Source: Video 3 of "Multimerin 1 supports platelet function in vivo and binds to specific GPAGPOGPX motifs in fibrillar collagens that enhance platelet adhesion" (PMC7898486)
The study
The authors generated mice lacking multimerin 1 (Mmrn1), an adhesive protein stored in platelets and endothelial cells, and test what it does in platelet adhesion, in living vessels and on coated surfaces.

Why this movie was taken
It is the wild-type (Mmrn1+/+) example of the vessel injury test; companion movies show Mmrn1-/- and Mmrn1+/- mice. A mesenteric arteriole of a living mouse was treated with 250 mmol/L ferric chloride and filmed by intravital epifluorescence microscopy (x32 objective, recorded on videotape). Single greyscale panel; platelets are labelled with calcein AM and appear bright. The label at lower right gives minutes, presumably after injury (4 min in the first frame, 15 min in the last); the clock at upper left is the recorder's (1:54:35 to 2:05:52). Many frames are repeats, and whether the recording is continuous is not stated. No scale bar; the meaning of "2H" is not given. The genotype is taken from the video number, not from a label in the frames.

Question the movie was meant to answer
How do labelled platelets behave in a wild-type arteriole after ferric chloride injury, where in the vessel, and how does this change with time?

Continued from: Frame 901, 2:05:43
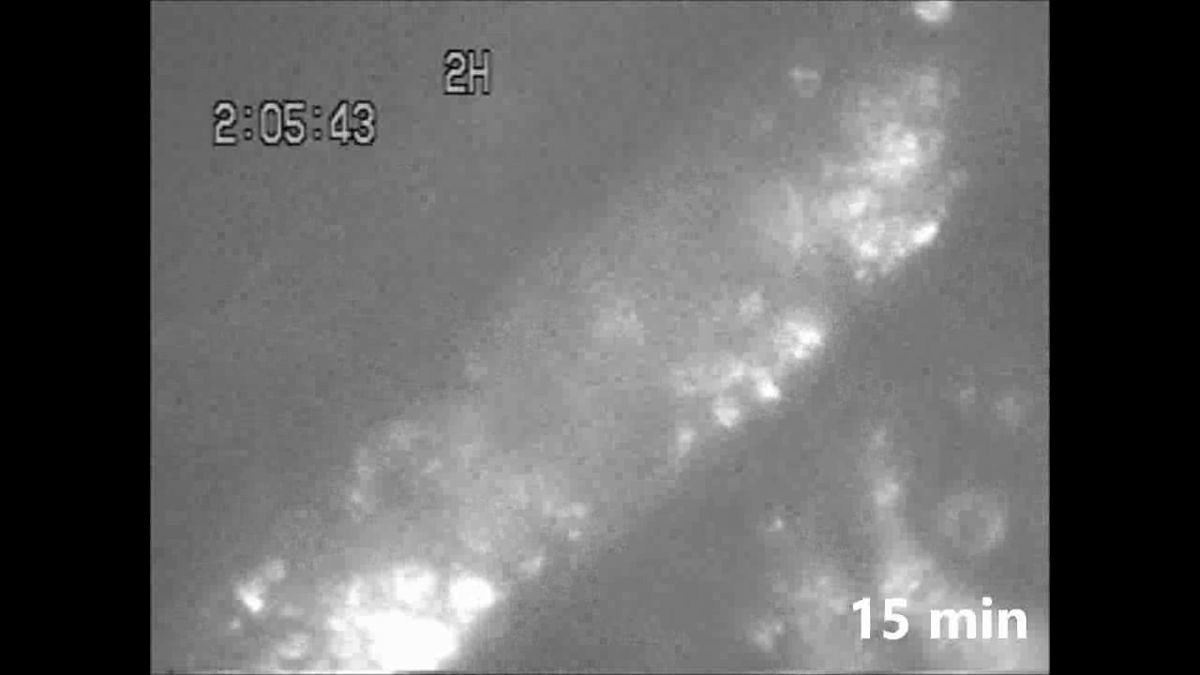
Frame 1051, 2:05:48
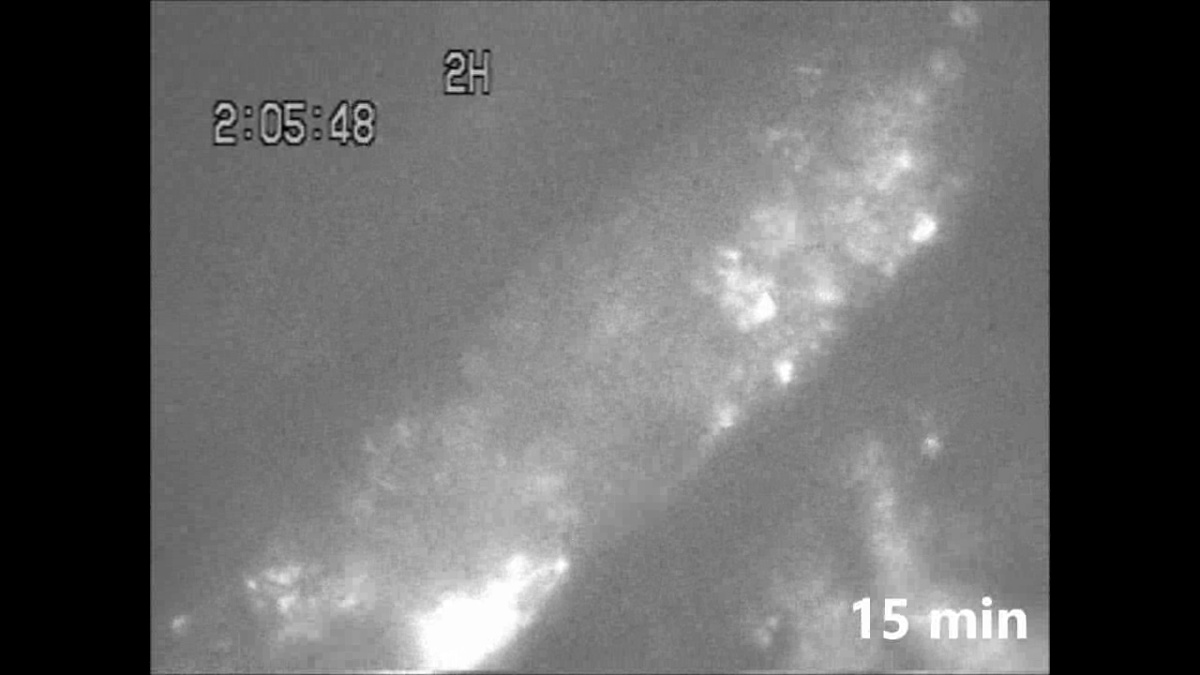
Aggregates at 15 min still break off and are caught again downstream. Since the field is nearly still, this is real change. In the middle row, a calcein-labelled marginal point and a brighter one in the end cluster keep nearly the same places, as integrin-locked platelets would.

The dense mass gives up material in two ways. At 2:05:45 a bright clump appears on the wall at its leading edge, creeps toward the middle row and leaves about a second later, when an elongated body lies just beyond it. Then, near 2:05:47, the mass loses much of its lumen side. Within about 0.2 s a sizeable cluster appears on the lumen side of the middle row, at a similar depth and nearly two vessel widths farther along, and stays. It is probably that same piece, carried by flow and recaptured, though its passage is too fast to follow. Either way it arrives too suddenly for platelet-by-platelet growth.

The creep from the mass toward the middle row marks the probable flow direction, the same as in earlier episodes. Fainter platelets also partly fill the gap toward the end cluster, downstream.

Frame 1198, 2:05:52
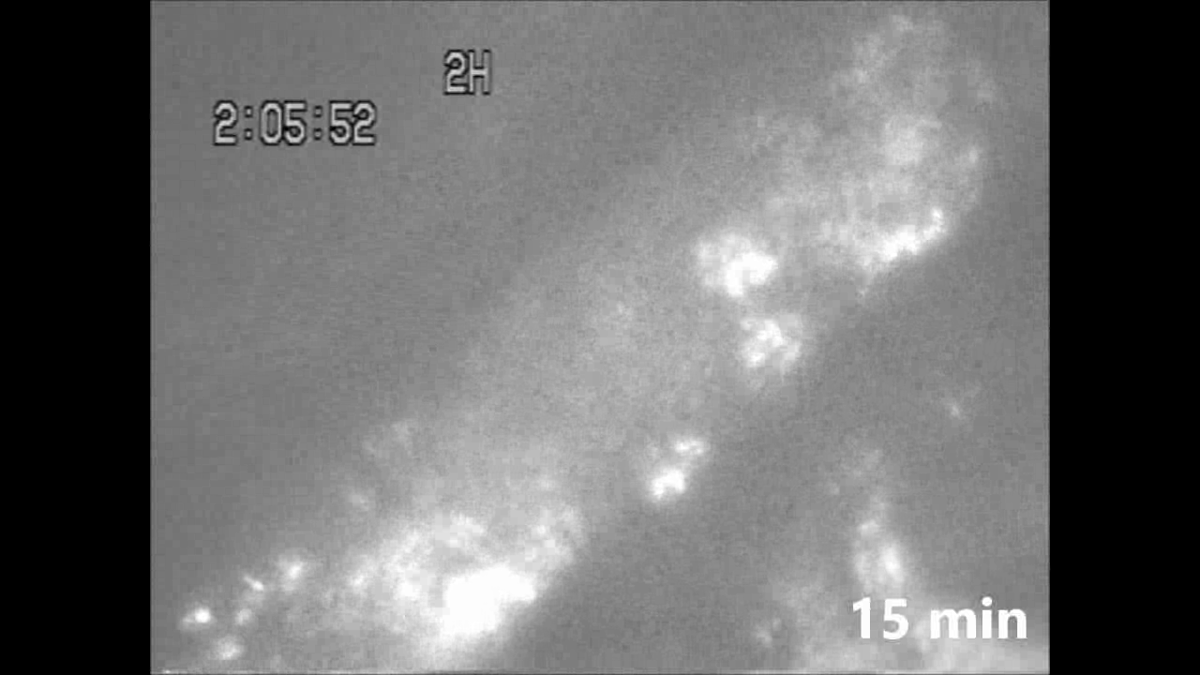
Platelet aggregates at 15 min still break, slide and reattach, so this thrombus is not yet consolidated. Around 2:05:48 a clump appears on the sharp wall just beyond the dense mass's tapered edge. It shifts toward the middle row and by 2:05:49 a two-part body stands there and holds its place for the last three seconds. It is probably a piece of the mass that slid or broke off and was caught again, with αIIbβ3 bonds arresting it.

Farther downstream, wall platelets let go and move on. One marginal point of the middle row is lost at about 2:05:49; another slides along the wall. The bright point of the end cluster, steady until now, leaves in the downstream direction at 2:05:49. Other platelets slide from the middle row over about four seconds and gather into a bright strip along the wall in the end cluster, so that strip grows largely by sliding, not new capture from blood.

The lumen-side cluster persists but reshapes, and a second one appears beside it at 2:05:50 and later enlarges. Such turnover indicates continuing flow. Occlusion of this wild-type arteriole is not shown.

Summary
Ferric chloride damages the arteriole's endothelium, and platelets bind the injured wall. In this model, GPIb-von Willebrand factor bonds slow them, then activated αIIbβ3 links them into aggregates under ADP, thromboxane and thrombin. These molecules are inferred here, since only calcein-labelled platelets are visible.

At 4 min (1:54:35-1:54:45), platelets mostly stream past, but a few hold on to the wall for up to about five seconds, creeping slowly downstream. By 8 min (1:58:36-1:58:46), a beaded platelet lining and deeper masses occupy one wall; its middle does not move, while its downstream end slides and rolling aggregates arrest there. At 10 min (2:00:37-2:00:47), a large two-lobed thrombus stays attached during tissue movement, while small aggregates glide toward its upstream end at about half a vessel width per second and its downstream side probably loses pieces. At 15 min (2:05:43-2:05:52), separate clumps and a dense mass remain along one margin; pieces leave the mass, and others settle downstream. Minutes are missing between episodes, so the fate of the two-lobed thrombus is unknown: it may have embolized, slid or left the field.

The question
The movie answers partly. Wild-type platelets progress from passing and seconds-long contacts (1:54:35) to wall-bound aggregates (1:58:46) and a large thrombus (2:00:40-2:00:44), then occupy smaller, unstable clumps at 15 min (2:05:52). Deposits form mainly along vessel margins, at many separate sites, and bulge into the lumen; the 10 min mass spans much of the visible width. Clearly bright deposits fill about 2% of the central field at 4 min, 32% at 8, 36% at 10 and 21% at 15, although automatic gain and field changes make these rough. Steady movement in one direction shows that blood still passes in every filmed episode, so occlusion is not shown. Onset, growth rate and embolization frequency cannot be read.

In the companion recording labelled Mmrn1-/-, similar deposits stay below 1% up to 36 min. The Mmrn1+/- file looks the same, but carries nearly identical clock times and seems to show the same vessel, so the two are not clearly independent. The contrast fits a role for multimerin 1 in platelet accumulation, as does earlier work on mice lacking Mmrn1 together with α-synuclein (PMC5175582), but single vessels cannot prove it.

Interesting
1. The thrombus seems to grow by catching ready-made aggregates, some shed just upstream. At 2:05:47 the dense mass loses its lumen side and, within about 0.2 s, a cluster settles nearly two vessel widths downstream. Others roll and stop (1:58:44) or slide into the end cluster. Moderately sure; no piece is tracked through the whole jump. Fast confocal imaging with sparse two-colour platelet labelling would trace each piece's origin.

2. Attachment is patchy and differs in strength: the middle of the 8 min lining stays fixed while its downstream end slides, and 15 min clumps are separated by gaps. Capture sites may follow uneven endothelial loss or von Willebrand factor deposits, and sliding parts may lack fibrin. Sure of the pattern, unsure of the cause. Imaging endothelial, von Willebrand factor and fibrin labels with platelets would test it.

3. Calcein-positive cells outside the arteriole move opposite to its creeping platelets at 4 and 15 min, so they probably lie in a paired venule. Some may be leukocytes or platelet-leukocyte aggregates, and ferric chloride may have activated this vessel too. Sure of the direction, unsure of the cell type. CD41, Ly6G and endothelial labelling, with vehicle-treated controls, would identify them.

